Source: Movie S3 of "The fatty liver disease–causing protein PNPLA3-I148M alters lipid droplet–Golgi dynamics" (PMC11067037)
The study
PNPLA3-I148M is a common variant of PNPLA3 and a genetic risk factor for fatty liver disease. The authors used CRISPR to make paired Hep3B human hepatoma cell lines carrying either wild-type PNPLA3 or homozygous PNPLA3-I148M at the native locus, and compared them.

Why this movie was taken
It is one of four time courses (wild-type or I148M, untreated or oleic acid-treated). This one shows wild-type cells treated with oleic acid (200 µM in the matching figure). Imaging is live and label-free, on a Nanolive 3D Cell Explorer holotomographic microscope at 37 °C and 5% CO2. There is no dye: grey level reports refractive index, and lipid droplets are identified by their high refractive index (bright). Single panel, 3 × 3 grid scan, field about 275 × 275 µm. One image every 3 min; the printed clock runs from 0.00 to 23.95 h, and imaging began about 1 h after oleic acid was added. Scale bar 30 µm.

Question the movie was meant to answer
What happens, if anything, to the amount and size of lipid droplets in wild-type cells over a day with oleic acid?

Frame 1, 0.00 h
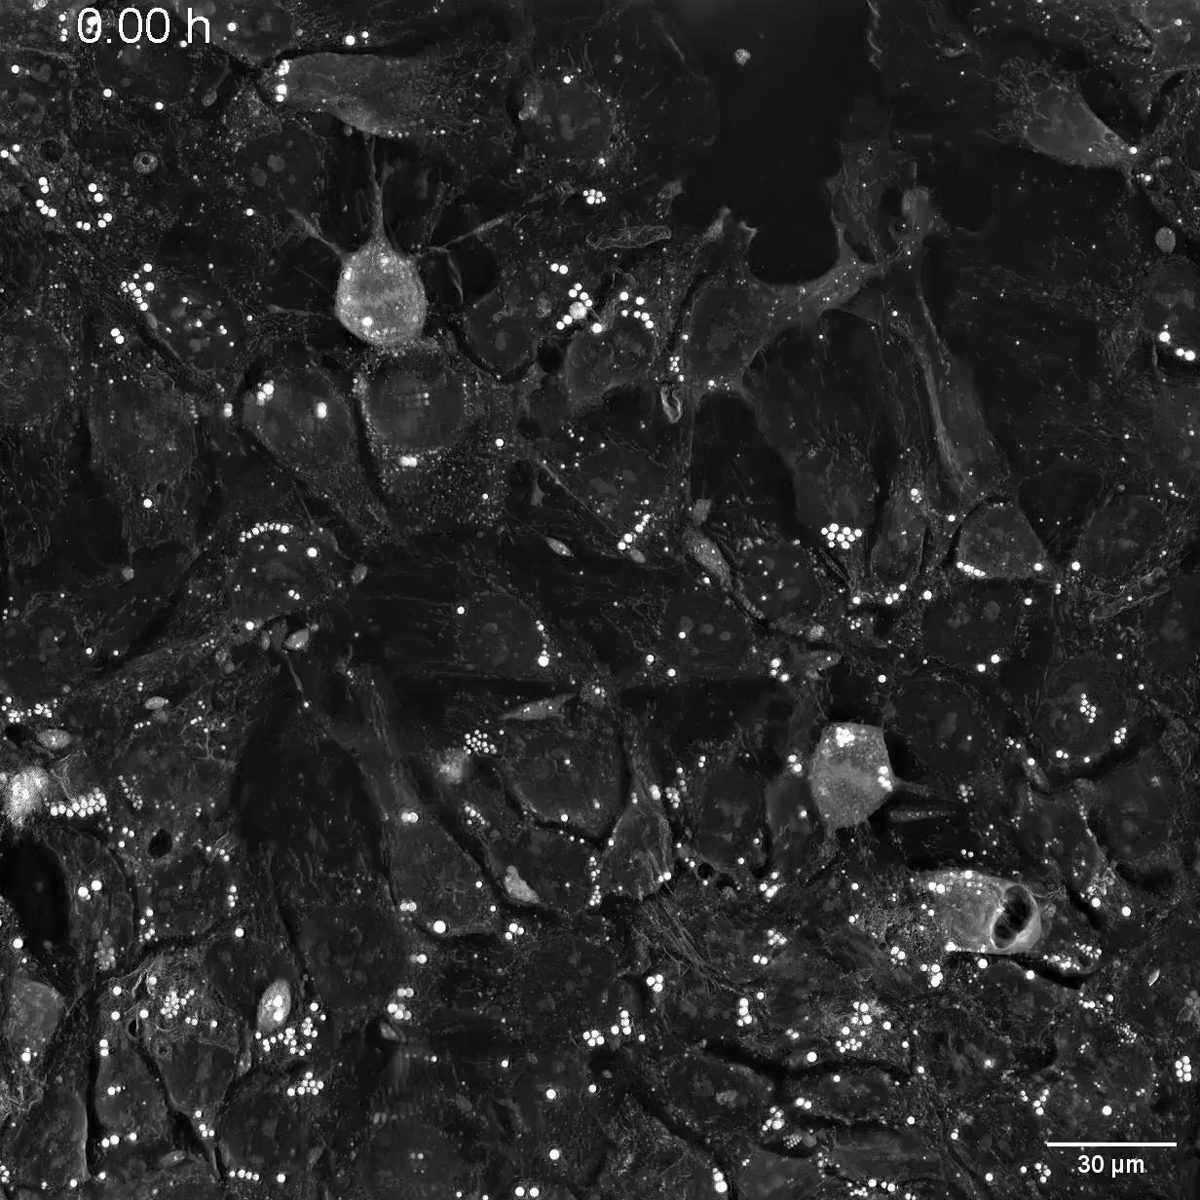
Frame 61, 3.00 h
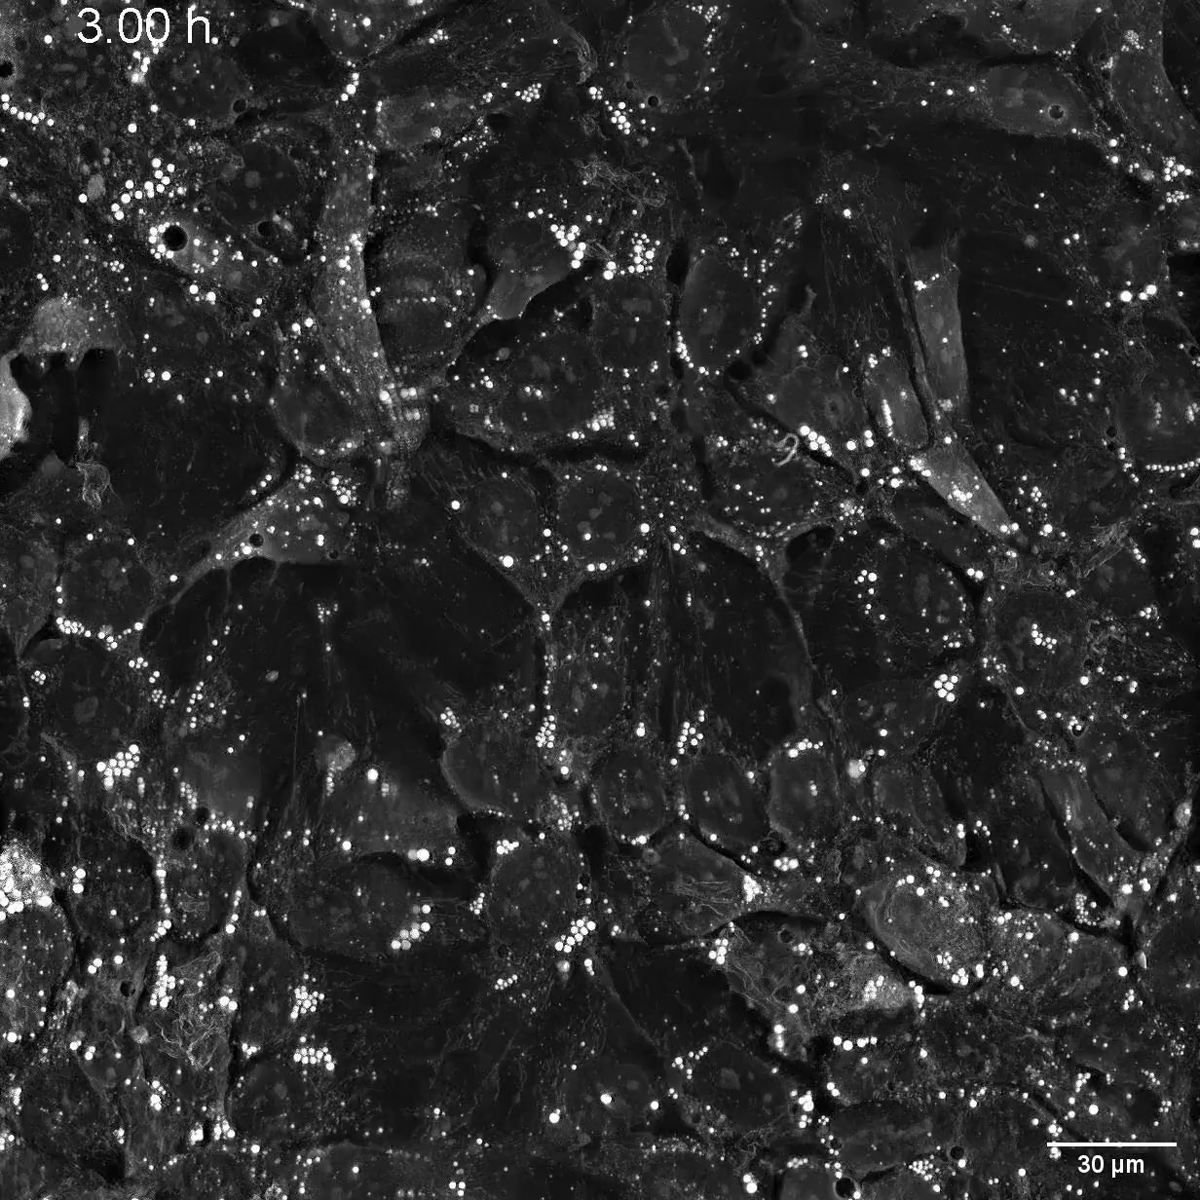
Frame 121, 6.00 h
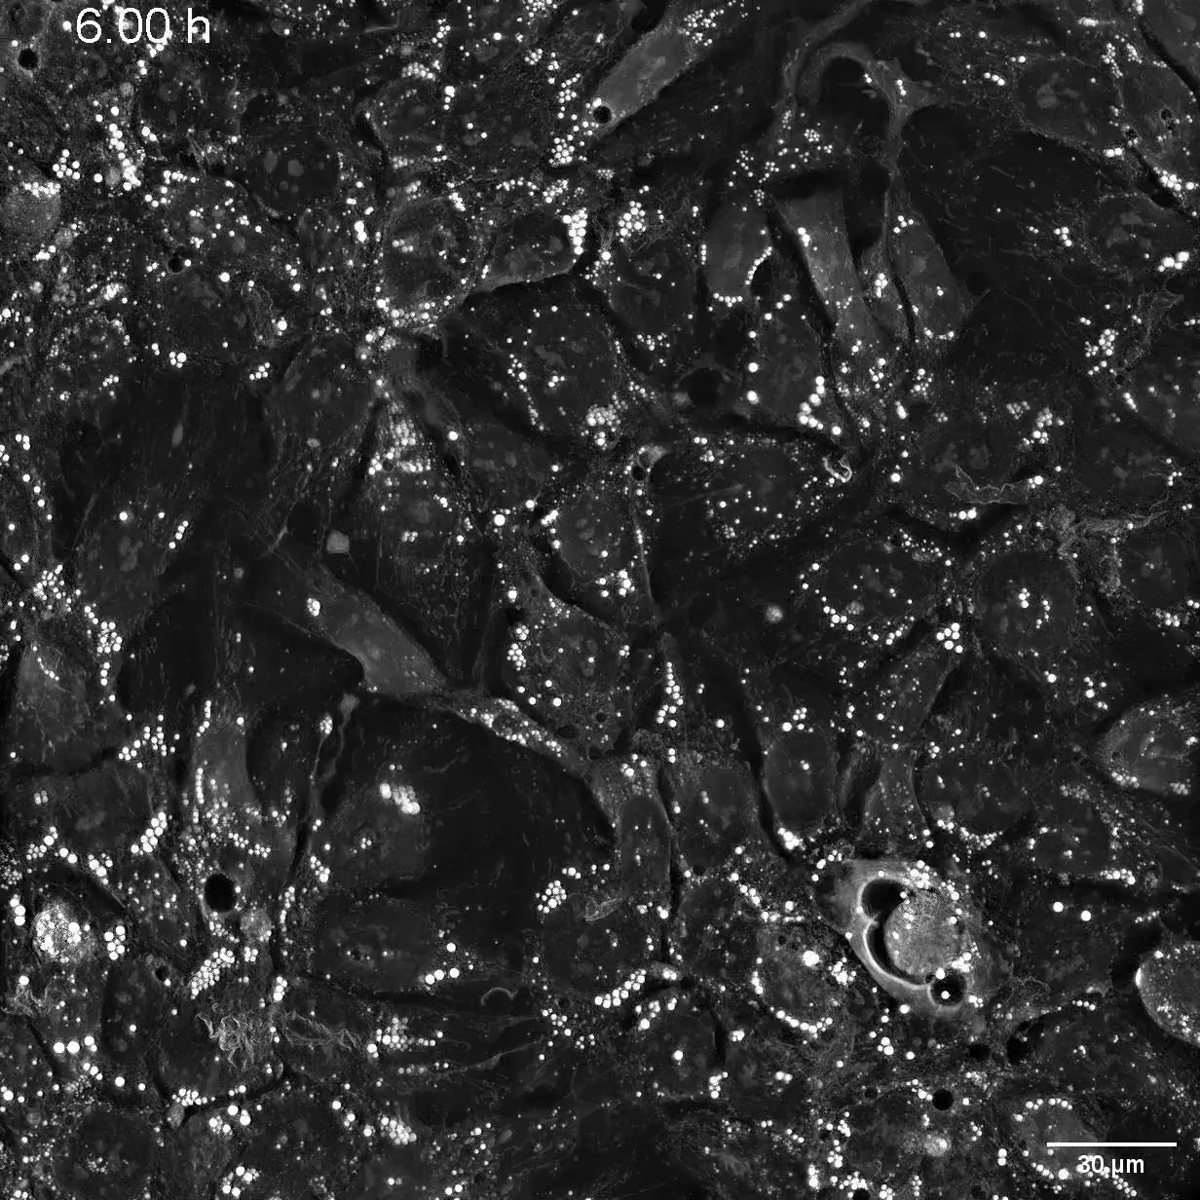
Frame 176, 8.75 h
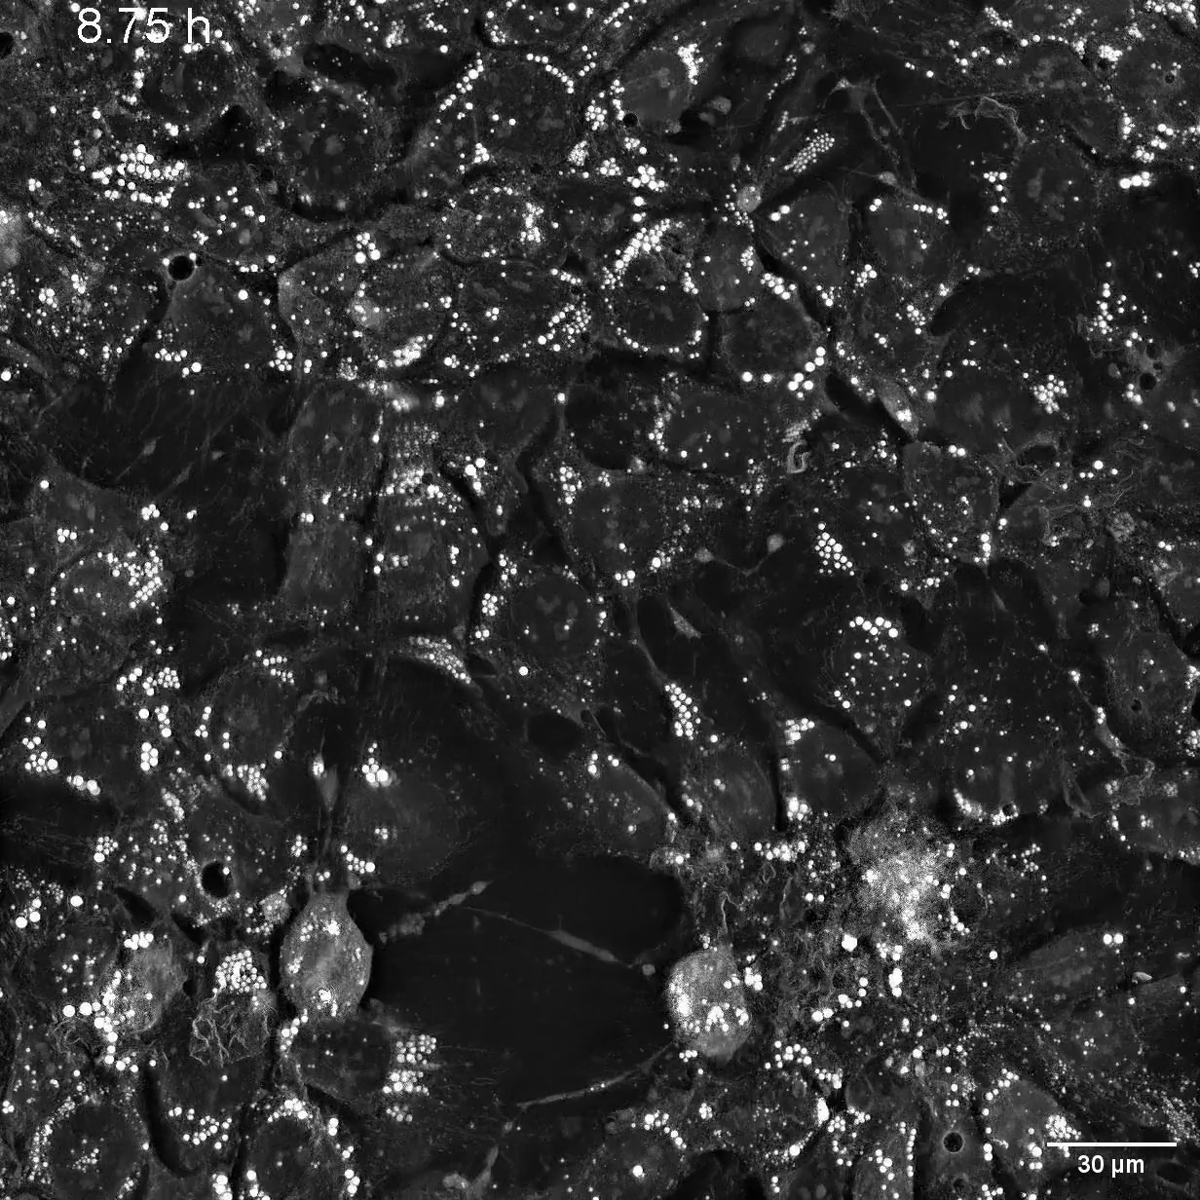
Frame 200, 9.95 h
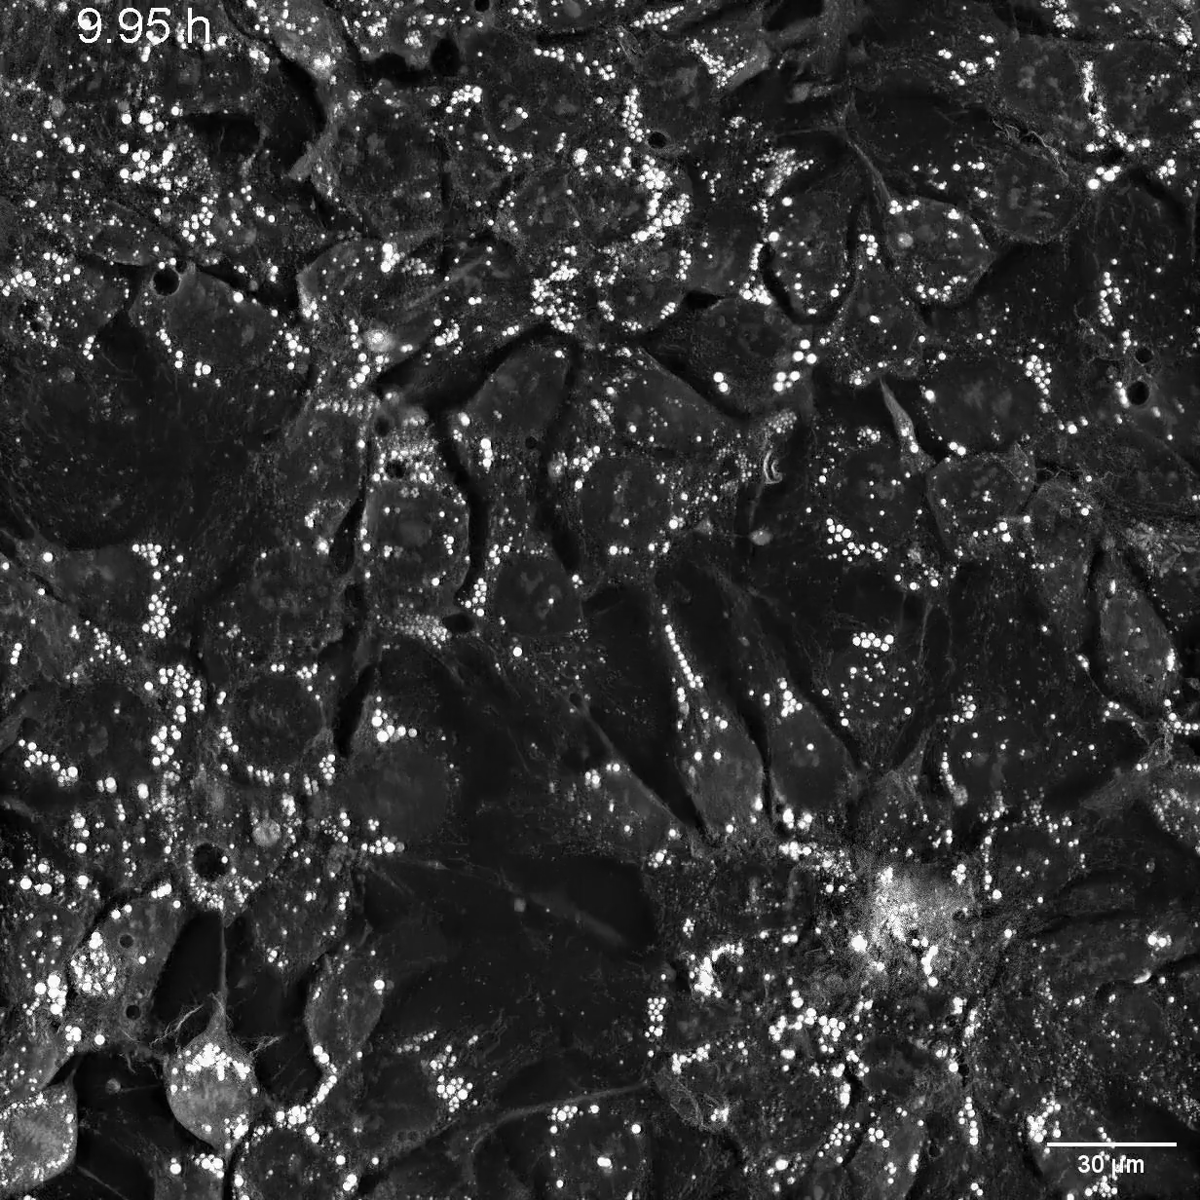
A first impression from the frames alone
A tangle of curly threads persists for most of the day and seems to pass through a division. Seen: a patch of wavy, moderately high-index threads about 15–25 µm across lies in the lower-left cells from the first frame. It is clear around frames 83–192, is still present at 232–352, and leaves thin remnants near 411–425. A cluster of distinct droplets sits against it for many hours. Around frames 192–206 the local cell rounds and divides, hair-like threads splay around the mitotic body, and by frames 219–247 a tangle is again visible inside a droplet ring in the re-spread cell. The notes mention only fine threads in general and read that ring as surrounding a nucleus. Inference: this could be a bundled filament aggregate (keratin-like), a clump of elongated mitochondria, or folded surface membrane. If it is one structure, it was inherited or re-formed after mitosis and may anchor the droplets.

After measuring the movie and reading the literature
Curly threads lie outside cells, outlasting one division
A tangle of curly threads that seems to sit in a liver tumour cell is most likely a mat of fibres on the outside: in the one division seen beneath it, the fibres were left hanging over bare ground as the cell rounded up, and threads lay over a re-spread daughter cell afterwards.

Two limits come first. The files hold no depth stack and no stain, so position in depth and composition cannot be tested. The decisive evidence is one division; I looked for a second and found none.

The first reader saw curly threads in lower-left cells for most of the day. They are real: present at frame 1, clear at 40-192 and 213-411, faint at 450. No frames are repeated or spliced. Tracking follows one drifting tangle from about 56 to 192, but the match score (0.74) barely beats a control patch (0.66), so identity rests mainly on the images.

The division shows where they lie. By frame 191 threads run past the cell's edge on both sides. When the cell rounds at 196-206, wavy bundles remain over the empty gap it leaves, at mean grey 66-86 against 19-24. A keratin bundle or mitochondria should have gone with the cytoplasm. Straight retraction fibres also appear and may be mixed in, but the curly threads were there hours before. By 213-219 threads again overlie the re-spread upper daughter. That she re-spread among the same fibres is inference, because the bright cell hides part of the interval.

Two other bundles agree: one slides onto the neighbour below between 104 and 188, and late threads reach from the daughter to the next cell.

The droplet anchor is not supported. Cluster and tangle are 26.1 µm apart at frame 96 and 10.6 µm at 148, and in the one division the droplets leave with the cell.

Comparable strands or mats occur in 3 of 3 other movies, including both untreated ones. So neither oleic acid nor the variant is required. Amounts were not compared, because my detector missed the known tangle.

The source paper uses the movies only for droplets and neither mentions nor marks threads in what I read and viewed. The nearest paper opened shows label-free holotomography of collagen gels with cells moving the fibres; others show cells moving and looping labelled fibrils. Left as new is the Hep3B setting and the single division (searches).

Conclusion: the observation is confirmed, and extracellular fibres are about 88% likely. Folded surface membrane, one of the reader's three identities, remains possible (about 8%); the other two are unlikely. Fibronectin, collagen and fibrinogen staining of unpermeabilised cells, with the depth stack, would decide.

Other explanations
1. Keratin-like or other aggregate inside the cell (about 3%). For: wavy bundles near droplets within the cell outline. Against: they stay over bare ground in the one division and cross between cells.
2. Elongated mitochondria (under 2%). Against: separate worm-like bodies are seen in flat S1 cells and look different; the tangle remains outside the rounded cell.
3. Retraction fibres, long microvilli or folded dorsal membrane (about 8%). For: straight retraction fibres appear at 200-206 and may be mixed with the brushes; the S2 sheet looks like folded film. Against: the curly threads predate rounding by hours and slide onto neighbours.
4. Stitching or reconstruction artefact (under 2%). Against: threads move with cells and have many orientations.
5. Unrelated threads in different cells in turn. Partly true: at least two bundles exist; but frames 56-192 follow one drifting tangle.
6. Anchor for droplets. Not supported: distance varies from 10.6 to 26.1 µm within hours and they part in the one division.

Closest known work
Nearest opened: PMC13174525 (passages): holotomography shows collagen fibres label-free and live cells displacing and bending them. Same: fibres bright by refractive index beside cells. Differs: reconstituted gels with HT1080 cells, collagen supported by second-harmonic signal; no division passage returned.
PMC12012225 (passages): labelled collagen fibrils from Saos-2 cells loop, bundle and are pushed by cells over 18-20 h. Differs: known collagen, bone tumour cells.
PMC6759523 (passages): live collagen around osteoblast-lineage cells; cites work that cell motion stretches and distorts matrix fibrils. Differs: labelled, bone cells.
PMC5118789 (abstract opening only): holotomography of droplets in hepatocytes.
Left as new: such threads in Hep3B cultures, and one label-free view of a cell rounding out of them and a daughter lying among threads again. Searches found no matching movie.

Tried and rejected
Whole-field ridge detector: missed the known tangle and fired on vacuole rims and cell edges, so amounts cannot be compared between movies. Local ridge-texture map: also marks droplet-rich patches and dead cells. Template score alone: control 0.66 against 0.74, so no proof of identity; backward track off target at frame 40. Search for a second division beneath a mat: S4 288-308 and S2 148-166 turned out to be divisions of neighbours, with the mat staying on other cells; neither is counted. S1 mat, frames 60-250: no overlying division.

